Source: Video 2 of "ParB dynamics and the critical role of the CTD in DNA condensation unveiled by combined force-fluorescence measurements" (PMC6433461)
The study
The authors combine lateral magnetic tweezers with TIRF fluorescence microscopy, so that they can set the force on single DNA molecules while watching ParB on them. They study non-specific ParB binding, DNA condensation and the role of ParB's C-terminal domain. This is purified protein in a flow cell; there are no cells.

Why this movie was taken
It is part of the basic description of the method. A single DNA molecule of about 24 kbp without parS sites is anchored to the coverslip and pulled sideways, at about 1 pN in these experiments, through a 1 µm magnetic bead. Green is ParB labelled with Alexa Fluor 488, at 250 nM; the DNA itself is not dyed. Beads can also fluoresce, through labelled protein on extra DNA. TIRF excites only a thin layer near the glass, and the DNA is slightly tilted. Single panel; printed clock, apparently min:s, 0:0 to 1:16; playback 5x accelerated. Scale, flow and injection time are not stated for this movie.

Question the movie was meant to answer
How does the ParB fluorescence along a stretched DNA molecule behave over time under continued imaging?

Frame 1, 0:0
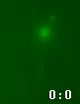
ParB is a dimeric DNA-binding protein that helps bacteria partition their chromosomes. In other work, it loads at parS sites and also binds DNA non-specifically, with dimers bridging distant segments, partly through the C-terminal domain, and condensing DNA when tension is low. Here a parS-free molecule of about 24 kbp, fixed to the glass at one end and to a magnetic bead at the other, leaves only the non-specific mode. A pull of about 1 pN probably keeps it extended against bridging. Because only ParB is labelled, the DNA shows up only where protein sits on it. Continued imaging asks whether that coat holds, grows or fades, which depends on exchange with free ParB as well as on bleaching.

At the start, ParB on the tether is barely above the haze, which probably includes free labelled protein. A faint, narrow streak in line with the bead marks protein on part of the DNA, probably the stretch nearest the anchor. The signal is lost toward the bead, where the tilted DNA may rise out of the TIRF layer, so the gap need not mean bare DNA. The bead glows strongest, probably from ParB on extra attached DNA. No compact cluster stands out on the tether, but one frame cannot distinguish sparse binding from early loading or weak excitation.

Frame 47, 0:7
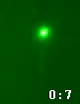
ParB already lies along most of the tether within the first second, from near the anchor almost to the bead. The line then gains nothing: its brightness above the haze stays level on the bead side and slips slightly near the anchor. Dimers bound non-specifically along the whole parS-free molecule would look like this, so the short streak of the first image was probably faint visibility rather than early loading. The bead-side stretch is weaker, as expected where tilted DNA rises out of the TIRF layer.

The bead's signal is a poor measure of binding: its total light swings more than twofold, with peaks at about 0:1, 0:2, 0:3, 0:6 and 0:7, while the bead wanders from side to side. A free bead at the end of a tether moves like this by Brownian motion, and in lateral tweezers beads have been seen to leave the evanescent field briefly (PMC5831119).

Other labelled particles come and go, one beside the bead in the first image and one at the edge of the view at 0:7; neither visibly joins the tether. The bead's mean distance from the anchor does not change and no compact cluster forms, so ParB has not visibly condensed the DNA under this pull.

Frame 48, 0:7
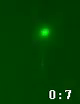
ParB has probably not left the DNA in this interval. Within the same clock second the bead dims by nearly half and the surrounding haze darkens by about a sixth, and the tether looks like a short anchor-side streak. Measured against the haze, though, the coat still reaches from the anchor side almost to the bead and is only slightly weaker. Dissociation from one molecule would not dim the haze around it, so a shared drop in excitation or image scaling is the simpler cause of the small loss, and the bead's larger loss probably comes from its bobbing in the steep excitation field. Bleaching of bound ParB cannot be excluded, but a drop this abrupt does not by itself show it.

A slightly brighter point on the streak could be a few neighbouring dimers, but one frame cannot establish a cluster. The bead keeps its distance from the anchor, so the DNA remains extended without visible condensation.

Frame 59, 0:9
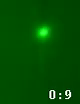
ParB remains spread thinly on the extended DNA, with no sign of net gain or loss. Its line sharpens, blurs and becomes indistinct within two seconds, while the bead dims and recovers. By 0:9 both bead and haze are brighter, yet the tether stands out less. A rise in excitation or image scaling could explain the shared brightening, and more free ParB near the glass could add to the haze. The lower contrast is therefore not evidence of unbinding. The brighter point on the streak did not hold its position, so it was probably not a stable cluster.

At 0:8 a separate fluorescent particle wanders back and forth to the side of the tether, flickering as it goes. At 0:9 it moves up close beside the bead and is then lost from view. It does not visibly join the DNA, but its last position is near enough to the bead that contact there cannot be ruled out. It is probably a ParB aggregate or ParB on loose DNA diffusing through the TIRF layer; its reversing path argues against strong steady flow. The bead keeps its distance from the anchor, so there is still no visible condensation.

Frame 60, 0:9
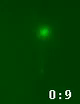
ParB on the DNA shows no resolvable gain or loss here. The bead dims by half and the haze by about a fifth within the same clock second, while the tether's brightness above the haze hardly changes. The bead's loss probably reflects bobbing out of the TIRF layer. The haze may have fallen with excitation or image scaling, although a pure excitation drop should also have dimmed the bound ParB, which is too faint here to decide it. The haze's rapid return also makes my earlier suggestion of extra free ParB gathering near the glass less likely, since it rose and fell along with the bead.

A faint point now sits toward the anchor end of the line. It could be a few neighbouring dimers, or DNA briefly lying closer to the glass, but it is near the noise and earlier points did not last, so it is not evidence of a cluster. The bead keeps its distance from the anchor, so the DNA remains extended. With swings this large from second to second, only a trend over many seconds could reveal bleaching or replenishment.

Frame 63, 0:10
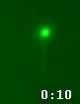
ParB still coats much of the extended DNA. The line is again faintly traceable from its anchor-side end into the bead's glow. Bead, haze and the bead-side part of the tether all brighten abruptly within the same clock second, so the regained line probably reflects excitation or image scaling revealing protein already bound, rather than a burst of loading. This supports the earlier view that the dimmer moments were not dissociation. By 0:10 the bead's centre brightens further while the haze dims slightly, so that last step belongs to the bead, most simply its bobbing closer to the glass.

The anchor-side point reappears where it was, now with a second one slightly toward the bead, though between these times the signal is a smoother streak. Uneven ParB occupancy or DNA height could produce this; stable clusters are not shown. The bead's mean distance from the anchor is essentially unchanged, so no condensation is visible. The anchor-side stretch is about a third fainter above the haze than in the first three seconds, while the rest of the coat is unchanged. Some label close to the glass may have bleached toward a balance with fresh protein, but a change in DNA height there would look similar.

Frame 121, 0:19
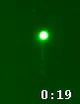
The bead comes down onto the glass here and is then held there. From about 0:11 to 0:18 it creeps toward the anchor, shortening the tether's projected length by roughly 7%, and its side-to-side Brownian wandering, vigorous until about 0:13, dies away until by 0:17 it is almost motionless. It brightens sharply between 0:11 and 0:13 while the haze does not rise, as expected if it sinks into the brightest part of the TIRF layer. The bead has therefore probably stuck to the surface, perhaps through its extra DNA and ParB; other work notes that surface contact damps the motion of 1 µm beads under lateral pull (PMC5831119). A faint speck beyond the bead and the anchor-side end of the line stay in place, so the field did not drift.

ParB stays on the DNA throughout. The bead-side half of the line brightens by about half or more and the anchor side does not, which fits that part of the DNA being lowered into the TIRF layer and does not require new loading. Slight bridging by ParB or a drop in pull could have drawn the bead in and down; the frames cannot say which came first. Once the bead is stuck, its position no longer reports the DNA's length, so later condensation could not show there. No compact cluster forms.

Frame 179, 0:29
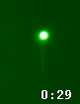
ParB holds its coat on the DNA through these ten seconds at a steady average brightness, with the line traceable from the bead's glow to the anchor-side end for most of the time. Its anchor-side part blurs and fades around 0:24 to 0:25 and is clear again by 0:26, so that dip was not lasting bleaching or unbinding. Bound ParB is either bleaching too slowly to show or being replaced by fresh protein from solution.

The faint speck beyond the bead, probably protein stuck to the glass, flickers near the detection limit and is not detectable at 0:29, which is too brief to mean that it bleached or detached.

The bead stays where its creep ended and hardly trembles, as expected if it is held on the glass. Its position therefore says little about whether ParB is pulling the DNA in, but no compact cluster forms on the line. The bead is too saturated to report binding. Another labelled particle appears to the side of the tether at 0:25, moves along it to beyond the anchor within about half a second, and is gone by 0:27 without visibly joining the DNA.

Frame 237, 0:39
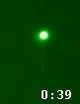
ParB still coats the extended DNA after almost 40 seconds of imaging, but the coat thins slightly. Its line is clear near 0:32 and weaker from about 0:33. By 0:36 to 0:39 its brightness above the haze is about a fifth lower than at 0:30, mostly in the middle and toward the anchor, while the haze is unchanged. This brings it back to about its average in the first ten seconds. Modest bleaching, net loss of ParB, or the DNA lifting a little on the anchor side could do this, and the change is small enough that image processing might contribute. Continued exchange with the 250 nM free ParB could be renewing the rest, though slow bleaching of long-lived bound protein would look similar.

The speck beyond the bead shows in the same place from about 0:30 to 0:38, then is lost again at 0:39. At 0:38 a bright particle appears beside the bead and moves away to the side of the tether without touching it.

The bead, apparently held on the glass, does not move, so it cannot test further condensation; no lasting bright spot forms on the tether.

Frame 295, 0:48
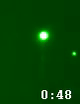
ParB stays on the extended DNA, with the coat's average brightness above the haze level across these ten seconds. Its line is clear to 0:43, where it blurs and almost vanishes in a single image as the bead dims, and is back in the next one, far too brief for bleaching or unbinding. It turns diffuse again from about 0:47 to 0:48 without a matching drop in signal, which could reflect DNA motion or image compression rather than lost label.

A bright particle appears well to the side of the tether at 0:41, close to where one was wandering at 0:39, and then stays put. It is probably a ParB aggregate, or ParB on loose DNA, that has stuck to the glass. It shows no obvious bleaching over about seven seconds, although its centre is saturated and many dyes or exchange could hide some. A second particle wanders past it at 0:42 to 0:43, and another lies directly beside the bead for a moment at 0:44; neither visibly joins the tether.

The bead holds its distance from the fixed particle and from the anchor, as a bead resting on the glass would.

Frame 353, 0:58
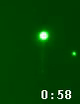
ParB still coats the extended DNA after almost a minute of imaging. Its line can be followed from the bead's glow to the anchor side at 0:51, 0:55 and 0:58, and its brightness above the haze is as high as ten to twenty seconds earlier, so the blurring at 0:48 was not the start of a lasting loss.

The particle stuck beside the tether helps interpret this. It has dimmed slightly at most over ten seconds, which suggests that excitation is steady and bleaching slow, though its saturated centre could hide part of a loss. If its protein does not exchange, the coat could persist over this span without replacement, so persistence alone does not prove turnover. Renewal from the 250 nM free ParB remains plausible.

Other particles, probably aggregates or ParB on loose DNA, appear beyond the bead at 0:51, beyond the anchor at 0:53 and to the side of the tether at 0:55. At 0:56 one passes close to the anchor-side end of the line and moves away again, leaving no bright spot behind.

A faint point near the anchor-side end at 0:58 is too weak to call a cluster. The bead remains motionless, consistent with its being held on the glass.

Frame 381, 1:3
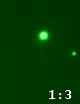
ParB remains on the extended DNA past one minute, with no net loss that can be separated from the flicker. Its line is traceable from the bead's glow toward the anchor at 0:59 and 1:0, where it is only slightly weaker, and is clear again at 1:1 and 1:2. At 1:3 the coat turns diffuse and barely visible within a fraction of a second, too quickly for bleaching.

Haze and bead begin to dim together from about 1:2. The stuck particle hardly changes, so a general loss of excitation is unlikely. The broad glow around the bead is shrinking as well, so light from above the glass, such as free ParB or out-of-focus label, may be falling; image processing could also contribute. The bead does not resume its wandering, which argues against its having lifted off the surface.

The persisting line fits bound ParB that bleaches slowly or is renewed from solution; these frames cannot tell which. The faint point near the anchor at 0:58 is gone by 0:59, so it was not a stable cluster. The bead keeps its place on the glass, so its position does not test condensation.

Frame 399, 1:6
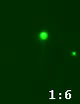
The background light collapses while ParB stays on the DNA. Within 1:3 the haze drops abruptly by about a sixth, to about a quarter to a third below its level at 1:1, and the wide glow around the bead shrinks with it, yet the stuck particle keeps its brightness above the haze and the DNA's line remains traceable at close to its former strength until 1:5. A fall in laser power would have dimmed the particle too. Loss of light from above the glass is more likely, for example less free ParB in solution or a steeper TIRF angle, although a change in image processing cannot be excluded. The bead stays motionless, so it has probably not lifted; its dimming may reflect loss of that glow, bleaching or protein leaving its extra DNA.

The line blurs twice early in 1:4 as the haze briefly brightens, and is sharp again at 1:5. By 1:6 only a short stretch next to the bead is plainly traceable, and the signal nearer the anchor falls from one image to the next. Bleaching or unbinding along the molecule should not be that sudden, and the background loses its fine grain around then, so image compression may be discarding faint signal; real loss of some ParB is not excluded.

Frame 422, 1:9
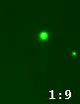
ParB still coats the DNA along its anchor-side part, so the shortened line at the start of 1:6 was not complete unbinding or bleaching there. The line reaches back toward the anchor within the same clock second, is clear at 1:7, shortens early in 1:8, then recovers and is broad but traceable at 1:9. Bleached label would not come back on the same molecules, so recovery requires either fresh ParB or, more simply, bound protein crossing the detection limit as the DNA moves or the image is processed. On average the coat stands out only about half as much above the haze as it did before 1:3. Some ParB may have gone, as expected if less were free in solution, but the faint background is now nearly featureless and frozen between images, so compression could be hiding signal. The stuck particle stays nearly constant, which argues against large excitation swings, and the slightly brighter haze at 1:9 means its line need not reflect extra loading.

A faint thickening near the anchor-side end at 1:6 to 1:7 does not last, so it is not a stable cluster. Another particle is briefly visible far to the side of the bead at 1:6 and gone by 1:7, without joining the tether. The bead stays fixed on the glass.

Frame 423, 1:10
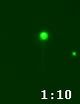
ParB still coats the extended DNA at 70 seconds, with no further change beyond the usual flicker. Its line is thinner and fainter than in the image just before but can still be followed from the bead's glow to about the same anchor-side end, so protein remains along the molecule and has not withdrawn from one part of it. The broader line at 1:9 was therefore probably image processing, or blur from DNA motion, rather than a thicker coat. The haze darkens slightly while the bead and the stuck particle hold their brightness, so the excitation has not clearly fallen.

Persistence this long fits a balance in which free ParB replaces bleached or departing dimers, but slowly bleaching, long-lived protein would look the same. Comparing the decay with free ParB washed out, or at a different laser power, could separate the two. The bead stays fixed, as it has since it settled on the glass, so it does not report on bridging.

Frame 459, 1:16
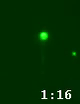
ParB is still on the extended DNA when the movie ends, 76 seconds in. Its line is traceable at 1:11 and 1:12, grows diffuse and almost vanishes between 1:13 and 1:15, then returns at 1:16, clearest in the bead-side half and the middle. The bead barely changes, so this dip, like earlier ones, probably reflects DNA motion or image processing near the detection limit.

At 1:12 a labelled particle passes right beside the middle of the tether, the closest approach to it so far, and is gone by 1:13. It leaves no bright spot on the line, so it did not bind lastingly. Another appears beyond the anchor at 1:14.

Overall, the movie favours a sustained coat, as expected if free ParB at 250 nM keeps replacing bleached or departing dimers. There is no steady decline up to about 1:5; the line is about half as strong above the haze afterwards, where image compression may hide part of it. Persistence does not prove exchange, because the stuck particle has also kept most of its brightness over about 35 seconds.

A faint point near the anchor-side end persists from 1:13 to 1:16, but is too close to the noise to call a cluster. The bead has not moved since it settled on the glass, so its position cannot show whether ParB has condensed this parS-free DNA further.

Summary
ParB dimers bind DNA non-specifically through contacts that include the C-terminal domain (PMC5731820); they can also bridge distant segments and condense slack DNA. Here ParB coats a parS-free molecule pulled by a bead at about 1 pN. In other tweezers work the condensing force rises with ParB concentration and is only around 1 pN at 1 µM dimer (PMC4333373), so at 250 nM the pull should largely oppose bridging. The coat is traceable along most of the tether within the first second, flickers, recovers from each brief dip (for example at 0:24, 0:43 and 1:15) and is still present at 1:16.

Between about 0:11 and 0:18 the bead creeps toward the anchor, shortening the projected tether by roughly 7%, brightens strongly and loses its side-to-side Brownian motion: it has probably stuck to the glass. The bead-side DNA then shows more clearly. After that the bead's position no longer tests condensation. Labelled particles wander through; one sticks to the glass at 0:41. Around 1:3 the haze and the bead's wide glow drop abruptly. No stable cluster appears on the DNA.

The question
Mostly answered for the first 65 seconds. ParB fluorescence persists along the stretched DNA without a steady decay: its brightness above the haze rises by about a third as the bead settles, falls back by about a fifth between 0:30 and 0:39, and is then level to about 1:2. From about 1:6 it is roughly half as strong. That step comes within a fraction of a second and coincides with loss of fine grain in the image, so compression may exaggerate it; real loss is not excluded. Exchange with 250 nM free ParB, replacing bleached or departing dimers, is the expected explanation, but this movie alone does not prove it: the stuck particle also keeps most of its brightness from 0:41 to 1:16. Two other recordings of this study support exchange. After bleaching, a coat in free ParB regains roughly half its brightness in about 20 to 30 seconds, and a coat washed with buffer fades to near nothing within about a minute.

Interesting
First, the tether shortens once and the bead stops moving. Adhesion of the bead, perhaps through ParB on its extra DNA, is likely; confidence that it is surface-held is moderate to high. Whether limited ParB bridging or a force change drew it in is open. Bead-height tracking, bridging-deficient ParB, no-protein controls and force steps would test this.

Second, compact labelled particles drift past at 0:7 to 0:9, 0:25, 0:38, 0:42, 0:51 to 0:56 and 1:12 without visibly joining the DNA, even when one passes right beside it at 1:12. They are probably ParB aggregates or ParB on loose DNA; confidence that they carry several labels is moderate. Nuclease treatment, a DNA dye and ultracentrifugation of the protein could separate these.

Third, around 1:3 the haze falls by about a quarter to a third and the bead's glow shrinks, while the stuck particle keeps its brightness above the haze. A fall in laser power should have dimmed the particle too. Less free ParB, a changed TIRF angle or image processing could contribute; confidence in any one cause is low. Raw intensities, fresh ParB and varied laser power would distinguish them.

